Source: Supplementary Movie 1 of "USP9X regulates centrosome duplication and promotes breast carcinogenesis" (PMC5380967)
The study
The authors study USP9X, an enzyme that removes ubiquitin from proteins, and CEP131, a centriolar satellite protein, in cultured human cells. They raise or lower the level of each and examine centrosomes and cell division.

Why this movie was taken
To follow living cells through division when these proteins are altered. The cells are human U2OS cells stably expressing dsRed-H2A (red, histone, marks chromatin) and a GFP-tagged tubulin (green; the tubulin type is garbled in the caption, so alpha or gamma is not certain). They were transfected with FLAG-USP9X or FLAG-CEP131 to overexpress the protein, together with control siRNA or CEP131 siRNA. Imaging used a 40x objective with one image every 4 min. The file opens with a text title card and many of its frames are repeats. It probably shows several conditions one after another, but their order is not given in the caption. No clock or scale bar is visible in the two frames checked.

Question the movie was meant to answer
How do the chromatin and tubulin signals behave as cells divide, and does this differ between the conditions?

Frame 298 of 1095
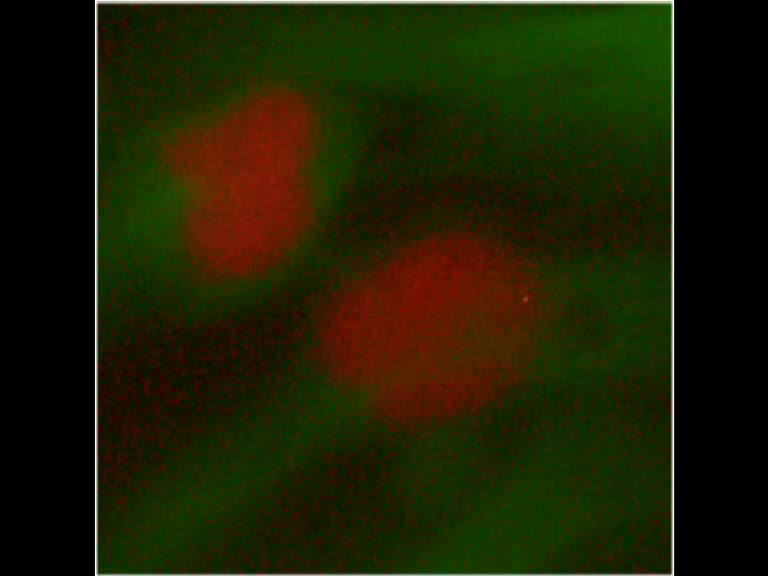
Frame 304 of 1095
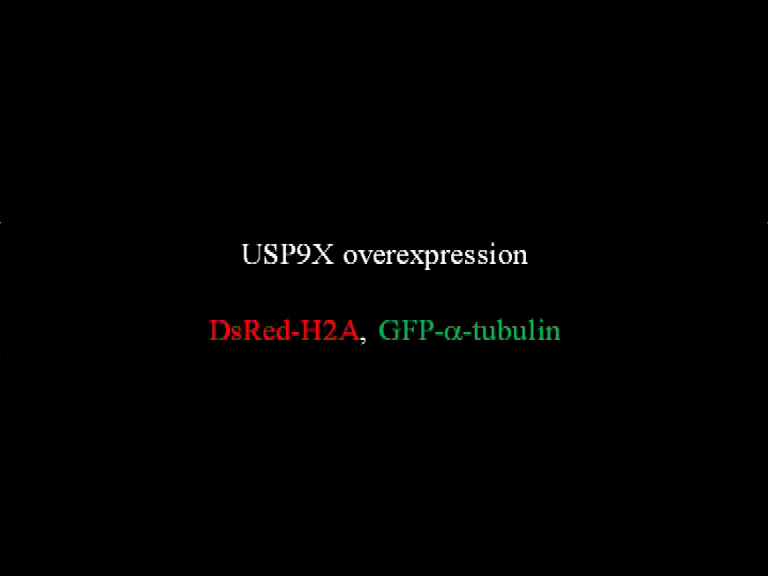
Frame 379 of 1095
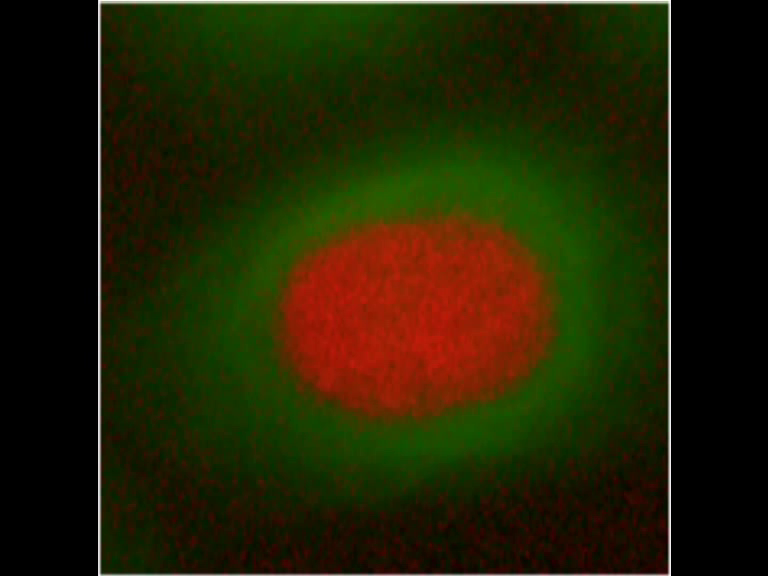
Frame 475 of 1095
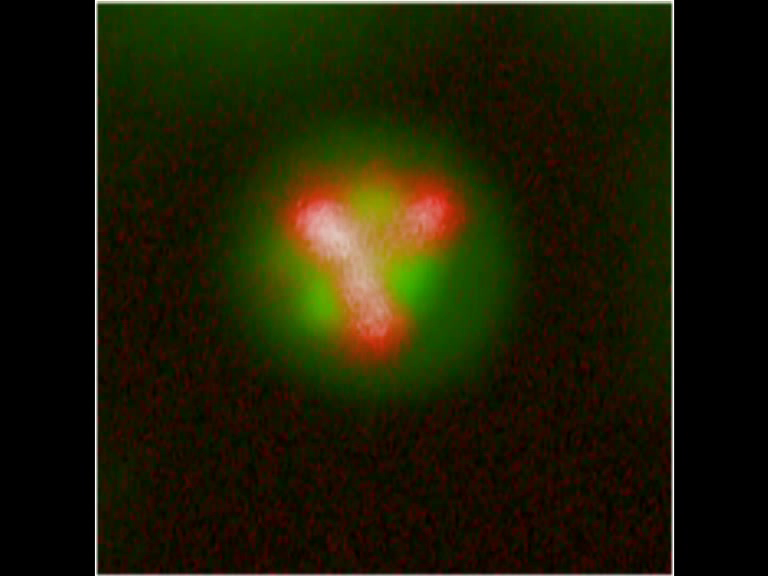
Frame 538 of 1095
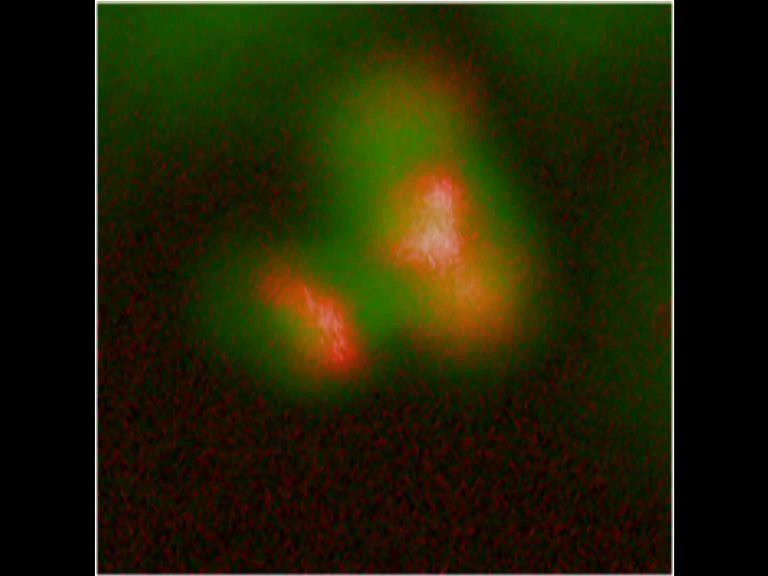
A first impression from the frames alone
The third pole appears after envelope breakdown, as one broad tubulin mass resolves into two. At 406 there are two unequal tubulin masses. At 437 the larger one is drawn out, with a separate chromosome group on its far side. By 469 there are three foci, and that group appears to have become the third arm of the Y-shaped plate. The third arm may therefore form when chromosomes stranded behind a wide pole are captured between two separating half-poles. Late resolution fits clustered surplus centrosomes coming apart, but also pole fragmentation or premature centriole separation. Those last two would not need overduplication. Blur and spindle tilt limit the reading.

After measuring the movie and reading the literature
Third spindle pole becomes visible late
In the one filmed cell with extra USP9X, two masses of spindle protein become three about half an hour after the nucleus breaks down, but the film cannot show whether a pole really split or whether a tilted three-pole spindle turned to face the camera.

What cannot be tested comes first. The movie is a single view of one USP9X-overexpressing cell, with tubulin but no centrosome marker and no depth series. It can show how many tubulin masses are visible, not how many centrosomes exist or why.

What is seen. After nuclear envelope breakdown (between images 391 and 399) there are two unequal tubulin masses, later three. Subtracting the colour overflow, there are two at 415, 431 and 439 and three at 447, 463 and 511 in all nine counting settings. A count without subtraction agrees. Image 455 is intermediate, giving three in two of nine settings. A separate chromosome group sits behind the wide mass at 423-439 and 455 and joins the plate at 447 and from 463. Supplementary Fig. 7a prints 455 before 447, opposite to the movie, and shape matching favours the figure. In that order the change is progressive, with three clear foci about 28 min after the first post-breakdown image.

What it means is close to even. A simulated three-pole spindle seen edge-on also gives two masses, a bar-shaped plate and chromosomes behind the wider mass, and the distance from the small pole to the others hardly changes, 98-102 px before and 88-95 px after. So tilt can explain 423-455. But rigid turning should leave the share of chromatin beyond the wide mass unchanged. It goes from 0.00-0.04 at 399-407 to 0.13-0.15, then 0.21-0.27, with an uneven 0.21 at 415. Tubulin in the two masses is also more unequal at 399-415 than two overlapped poles predict. Either poles really separate (48%) or three poles were already there and overlapped while chromosomes were still gathering (47%).

I earlier used images 519-527, where two masses seem to return before three-way separation, as proof that tilt hides a pole. The recount does not support this: both images give different counts by the two methods. I also wrongly said the red was saturated inside the cell.

Elsewhere in the file, 0 of 3 other cells repeat the pattern: the CEP131 cell has several foci from its first image after breakdown, and the other two are bipolar.

The paper reports multipolar spindles and more centrin foci after USP9X overexpression and prints this series; I found no comment on timing. Late gain of poles with rolling spindles is known after CENP-W depletion. What remains is one more example, cause unresolved, and a frame-order disagreement between movie and figure.

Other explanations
Tilt: three poles present from breakdown, two overlapping in depth until the spindle turned. About 47%, practically level.
For: simulation gives 2 peaks at 90 and 70 degrees, 3 at 50 or less; nearly constant height at 423-471; tubulin ratio near 2 at 431 and 455 (1.98, 1.83).
Weaker than I first claimed: the return to two masses at 519-527, just before three-way separation at 535. At 519 the count is 2 in 7 of 9 settings but 3 in the other 2 and 3 in the unsubtracted count (the two lower peaks 68 px apart). At 527 it is 2 in 9 of 9 subtracted settings but 4 unsubtracted, some at mask edges. So 0 of 2 images agree across both methods. The red does show three groups at both, the outer ones mostly dimmer (519: 152, 360, 244; 527: 331, 359, 229). It is suggestive, not a control.
Against: far-side chromosome share not constant, no separate far-side red peak at 399-415, and tubulin ratio 4.4-5.7 there. Rigid tilt alone does not fit 399-415; tilt plus chromosomes still gathering does.

Noise, display colour or frame order alone: about 5%. Against: two counting methods agree, and the same two-to-three result holds in either order.

Pole break-up without surplus centrosomes is included above at about 10%. The paper's centrin counts favour surplus centrosomes in the population, not in this cell.

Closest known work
Nearest: PMC4198083 (opened, passages). Live HeLa cells depleted of CENP-W form bipolar spindles whose poles then fragment, with "large scale rolling of spindles"; 95% had four centrioles. Same: poles increase after mitotic entry, and rolling occurs. Differs: cause, many cells, centriole stains. Left as new here: only one USP9X-overexpressing example, cause unresolved.
PMC12121739 (opened, passages): counts centrioles per pole to separate declustering from fragmentation, the test missing here; fragmentation occurs as cells approach metaphase.
PMC2719800 (opened, passages): multipolar prometaphases usually become bipolar; opposite direction.
PMC6687892 (opened, passages): early centriole disengagement gives transient multipolar spindles in RPE1.
PMC3226445 (opened, passages): U2OS pole fragmentation after Aurora-A inactivation; same cell line, different cause.
PMC6662699 (listing only): CEP131 overexpression and centrosome amplification.

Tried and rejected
My first version called the late pole a probable tilt artefact (60%) with 519-527 as an internal control; the recount did not support that control, and the far-side chromosome share went against rigid tilt. My claim that in-cell red was saturated was wrong.
Counting poles before breakdown: only a crescent at 391, so the stated refuting test cannot be done. Background drift to decide frame order: not decisive. Mass width against control: control half-spindles merge at 45% and are 53-81 px long at 70%, so width does not separate one pole from two. Summed tubulin per pole: too affected by over-subtraction and blur to decide.

